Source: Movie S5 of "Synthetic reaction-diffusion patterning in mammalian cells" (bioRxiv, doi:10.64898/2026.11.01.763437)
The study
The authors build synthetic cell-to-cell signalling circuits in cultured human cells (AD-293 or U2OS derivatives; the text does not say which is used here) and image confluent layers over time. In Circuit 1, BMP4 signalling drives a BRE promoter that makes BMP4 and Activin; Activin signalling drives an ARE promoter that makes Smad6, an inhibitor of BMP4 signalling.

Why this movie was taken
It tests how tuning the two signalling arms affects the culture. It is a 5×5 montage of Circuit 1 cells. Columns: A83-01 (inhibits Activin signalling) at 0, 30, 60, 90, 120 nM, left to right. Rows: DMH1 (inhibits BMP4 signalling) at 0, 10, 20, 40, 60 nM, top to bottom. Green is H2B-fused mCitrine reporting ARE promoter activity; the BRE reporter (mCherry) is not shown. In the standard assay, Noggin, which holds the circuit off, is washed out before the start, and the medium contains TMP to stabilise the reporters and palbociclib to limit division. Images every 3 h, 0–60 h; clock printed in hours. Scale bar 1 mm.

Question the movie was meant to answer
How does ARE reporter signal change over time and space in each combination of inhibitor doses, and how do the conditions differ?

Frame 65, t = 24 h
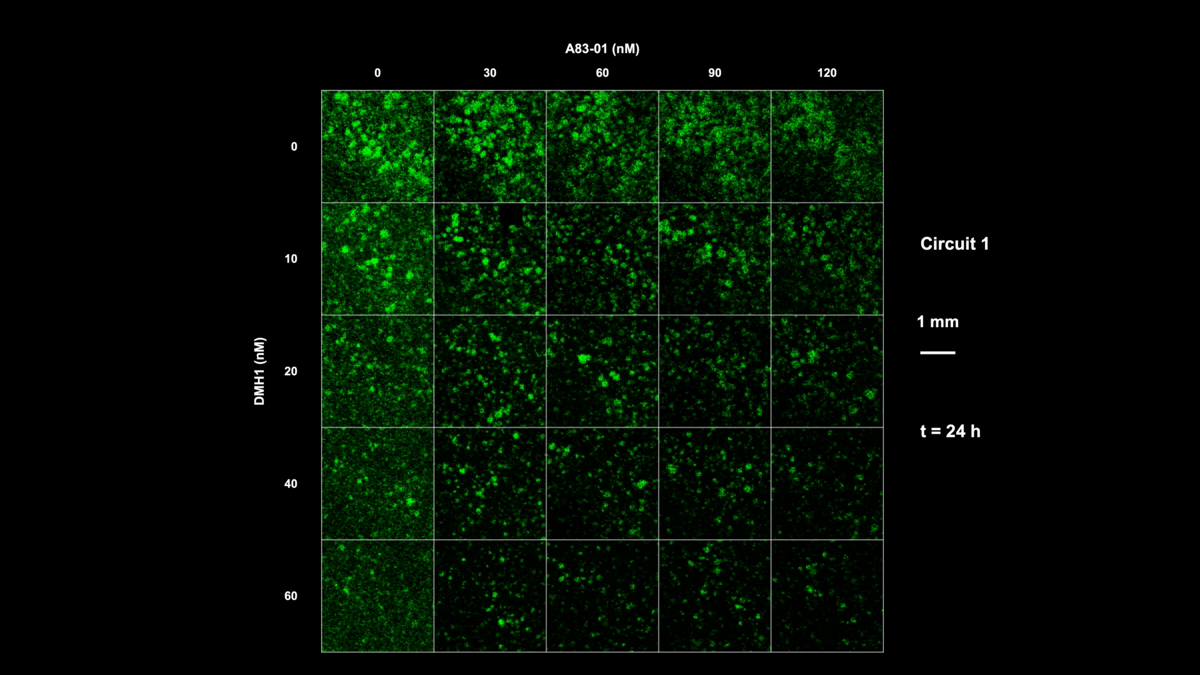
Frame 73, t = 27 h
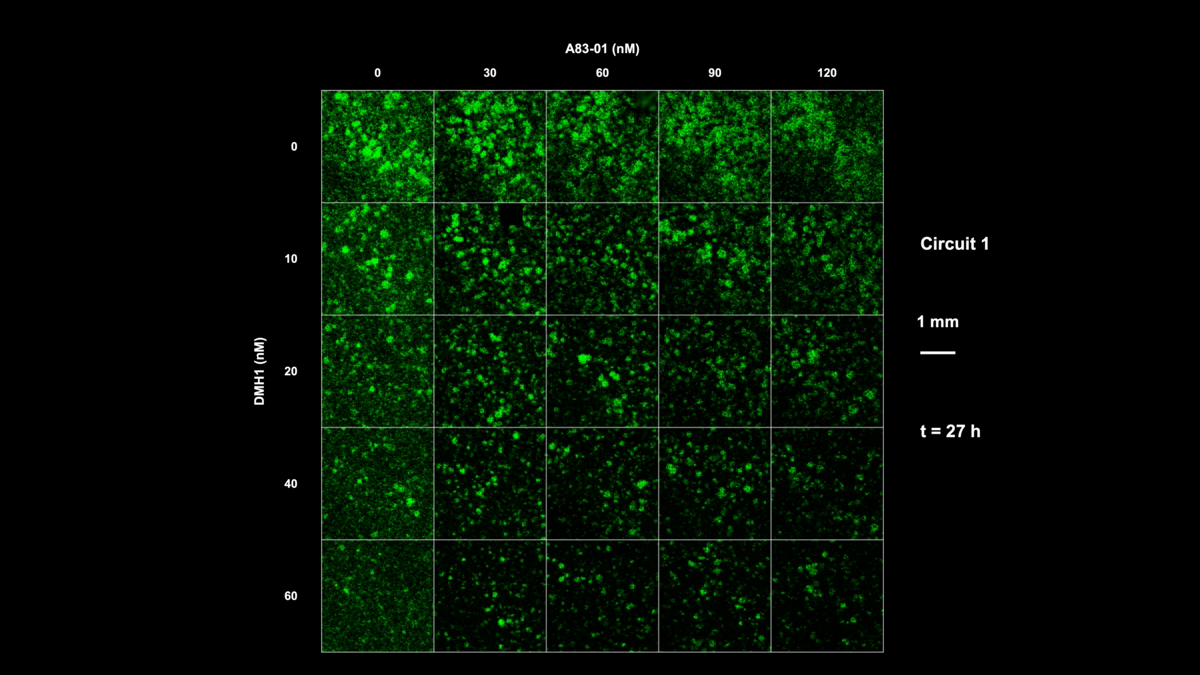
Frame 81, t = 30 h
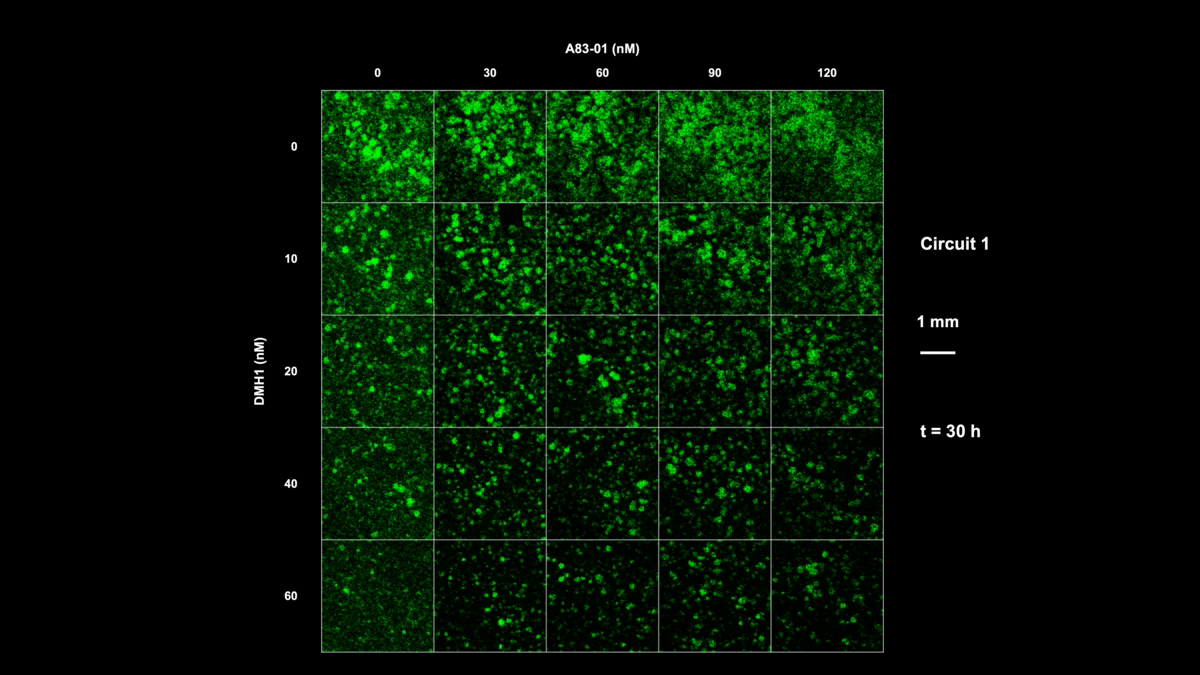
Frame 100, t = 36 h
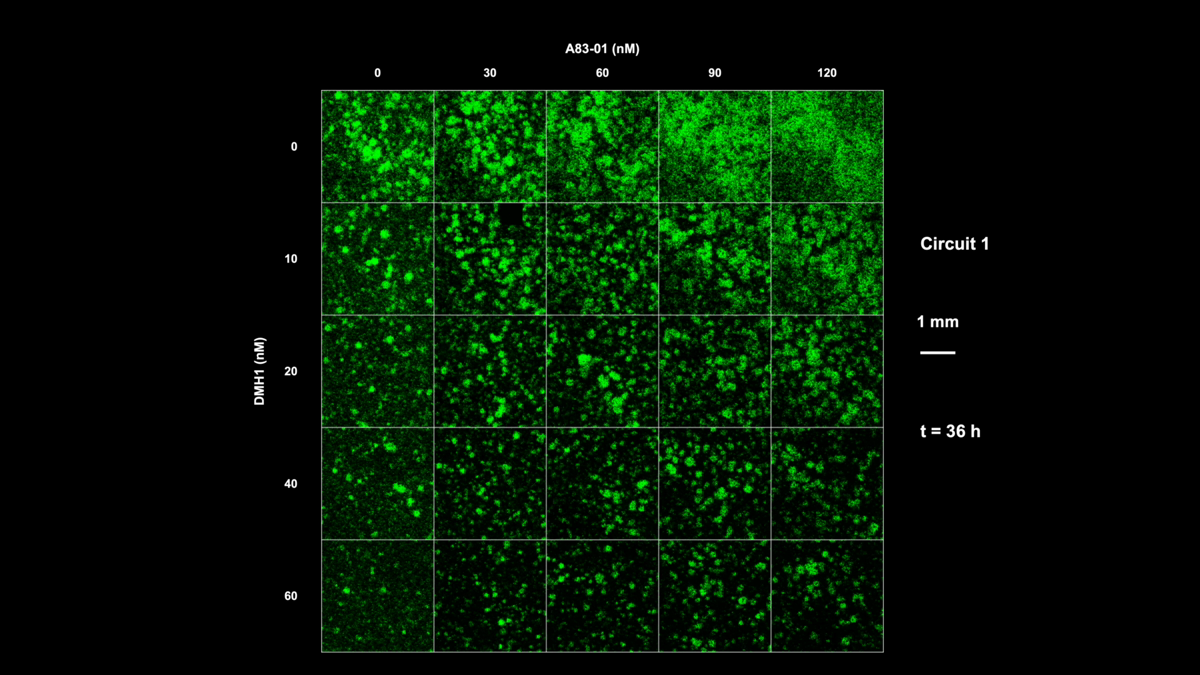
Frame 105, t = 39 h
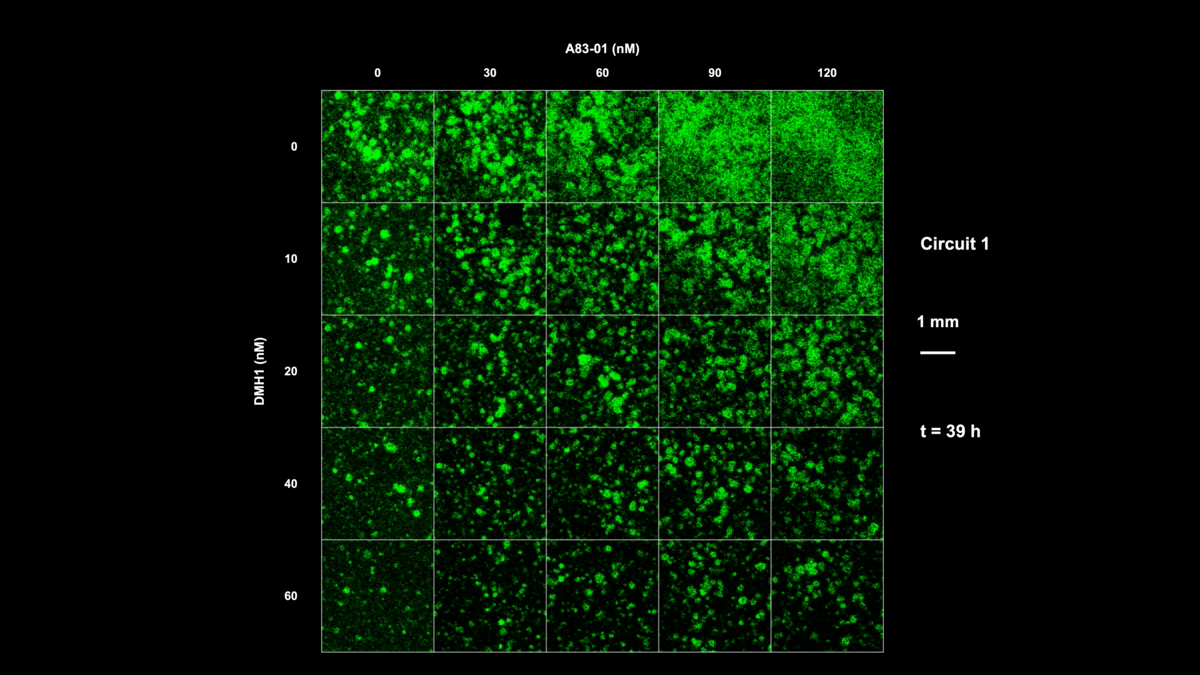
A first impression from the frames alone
Foci keep creeping outward very slowly when the Activin arm is blocked but hold a fixed width when it is open. Seen: between 24 and 60 h, foci at 20 nM DMH1 and 120 nM A83-01 widen from about 0.17 to 0.25 mm and merge. At 30 nM A83-01, comparably bright foci stay near 0.12-0.15 mm, so brightness alone does not explain the widening. Derived from the notes' measurements: the edge moves about 1 µm/h, roughly one cell diameter in 10-20 h. Inference: this is too slow for free ligand diffusion alone. It suggests cell-by-cell recruitment near threshold, with Smad6 pinning the edge when Activin signalling is open. Blocking the inhibitor would then turn a pinned front into a creeping one.

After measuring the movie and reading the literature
Weaker inhibition lets active cell patches keep widening
In one movie of a synthetic signalling cell layer, tracked patches of active cells widened more between 24 and 60 hours the more the long-range inhibitory signal was blocked, largely as this type of circuit predicts; the cause at the patch edge was not tested.

In Circuit 1, BMP4-active cells make more BMP4 and also Activin, which brakes BMP4 signalling through Smad6. The first reader saw foci creep outward when A83-01 weakens the Activin arm and hold a fixed width when it is open. The proposed cause could not be tested: this movie has no BRE channel, no Smad6 removal and no nuclear marker, and one pixel is 28.6 µm.

The widening is real in this one movie. At half of each focus's own brightness, tracked foci at 20-60 nM DMH1 widened between 24 and 60 h by 0 µm at 0 nM A83-01 (n=13), 50 at 30 nM (n=14), 85 at 60 (n=19), 164 at 90 (n=35) and 221 at 120 (n=21). Backward tracking gave 14, 50, 89, 150 and 271. At equal final brightness foci were 189 µm wide at 30 nM and 329 µm at 90-120 nM (n=12 and 50). Brightening with clipping does not reproduce this. Tested panels do not drift.

Two claims fail. Foci at 30 nM are not fixed: they widen at about 0.7 µm/h. And the speed is graded, reaching 3-4 µm/h at 120 nM with merging and about 1-2 µm/h in unmerged foci, of which only 4-5 remain at 120 nM. Even the flat 0 nM result is limited to 13 foci; two backward-tracked foci there widened by 110 µm, and cruder measures rise. In the 60 nM DMH1 row with looser tracking, 30 nM foci widened as much as 90 nM foci.

New green area appears mostly beside existing domains: 0.61 per 6 h at the rim against 0.02 far away at 40 nM DMH1 and 120 nM A83-01. Rim pixels are also lost. Late gain/loss in that row is 0.12/0.17 at 0 nM and 0.56/0.02 at 120 nM, so 'pinned' is too strong.

The likeliest cause is the designed one, partial loss of lateral inhibition. A growing Activin halo around a fixed BMP4 core would also move the green edge. Fig. 4B, where BRE-positive area rises with A83-01, favours domain growth without settling it. Slowness is not evidence for a relay: most of my runs of the published equations settled, shrank or swept the field, but one grew slowly at about 2 µm/h.

The paper already reports that less Activin signalling gives more, larger, merging domains. I found no widening rate or edge turnover against dose in what I read. PMC13232235 shows inhibitor strength setting where a domain arrests. This is a modest quantitative new case of a known kind.

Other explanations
1. Growing Activin halo around a fixed BMP4 core (about 35%, may co-exist): the radius above the ARE threshold moves out as the core makes more Activin, with no relay. For: only ARE is shown, and the paper finds mCitrine broader than mCherry. Against: Fig. 4B red area also increases. Not excluded.
2. Display brightening or clipping: excluded as the main cause (matched brightness and gain null).
3. Satellite nucleation and merging: strong at 120 nM A83-01 with 20 nM DMH1 (turn-on 0.05 per 6 h far, 0.70 near). Unmerged foci still widen, but at 120 nM these are only 5 and 4 foci. Perhaps 30-50% of the 120 nM gain is merging (inference).
4. Division or migration: division is limited by palbociclib (paper text); no nuclear marker, cells unresolved. About 10% as main cause.
5. Slow speed as evidence of cell-by-cell recruitment: speed alone does not show it. My re-implementation of the published equations (4 settings from the off state; 24 seeded settings) settled, shrank or filled the field, and none crept at 1-4 µm/h to the end, though one seeded run (sigma 0.3, KB 2, KA 2) still grew from 624 to 748 µm between 18 and 48 h, about 2 µm/h in radius. So slow growth is possible in the plain diffusive model.

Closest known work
PMC13232235 (JAPI preprint, opened), nearest: synNotch relay plus secreted inhibitor. Without inhibitor, activation spreads until the plate is full; with it, domains arrest, and mean diameter falls from about 150 to 50 µm as inhibitor production rises; an arrest theory is argued to be architecture-agnostic. Same: inhibitor strength sets where an expanding domain stops. Different: contact activator, extracellular nanobody inhibitor, genetic titration. Left as new: a drug-graded widening rate and rim gain/loss over time in a BMP4/Activin/Smad6 circuit.
PMC6303393 (Sekine 2018, opened by keyword): Nodal-only circuit propagates between HEK293 cells; Lefty gives patterns. Different ligands, no Smad6.
PMC8789905 (abstract only): Nodal relay in gastruloids. PMC3461022 (abstract only): theory of travelling and pinned fronts.

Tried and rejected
Azimuthal-mean half-maximum: contaminated by neighbours; it also shows some widening at 0 nM. Panel autocorrelation: widens at 0 and 30 nM too and falls in filled panels. Unrestricted tracks wandered 3-6 px, so low-drift tracks were used, which cuts n (3 or fewer in several 60 nM wells). Absolute threshold confounds brightness, so a rescaled one was added. S1 event profiles were dominated by single bright cells and did not separate core from halo. Model runs are my re-implementation with coarse steps and few settings; one run grew slowly, against the idea that plain diffusion cannot give slow growth.

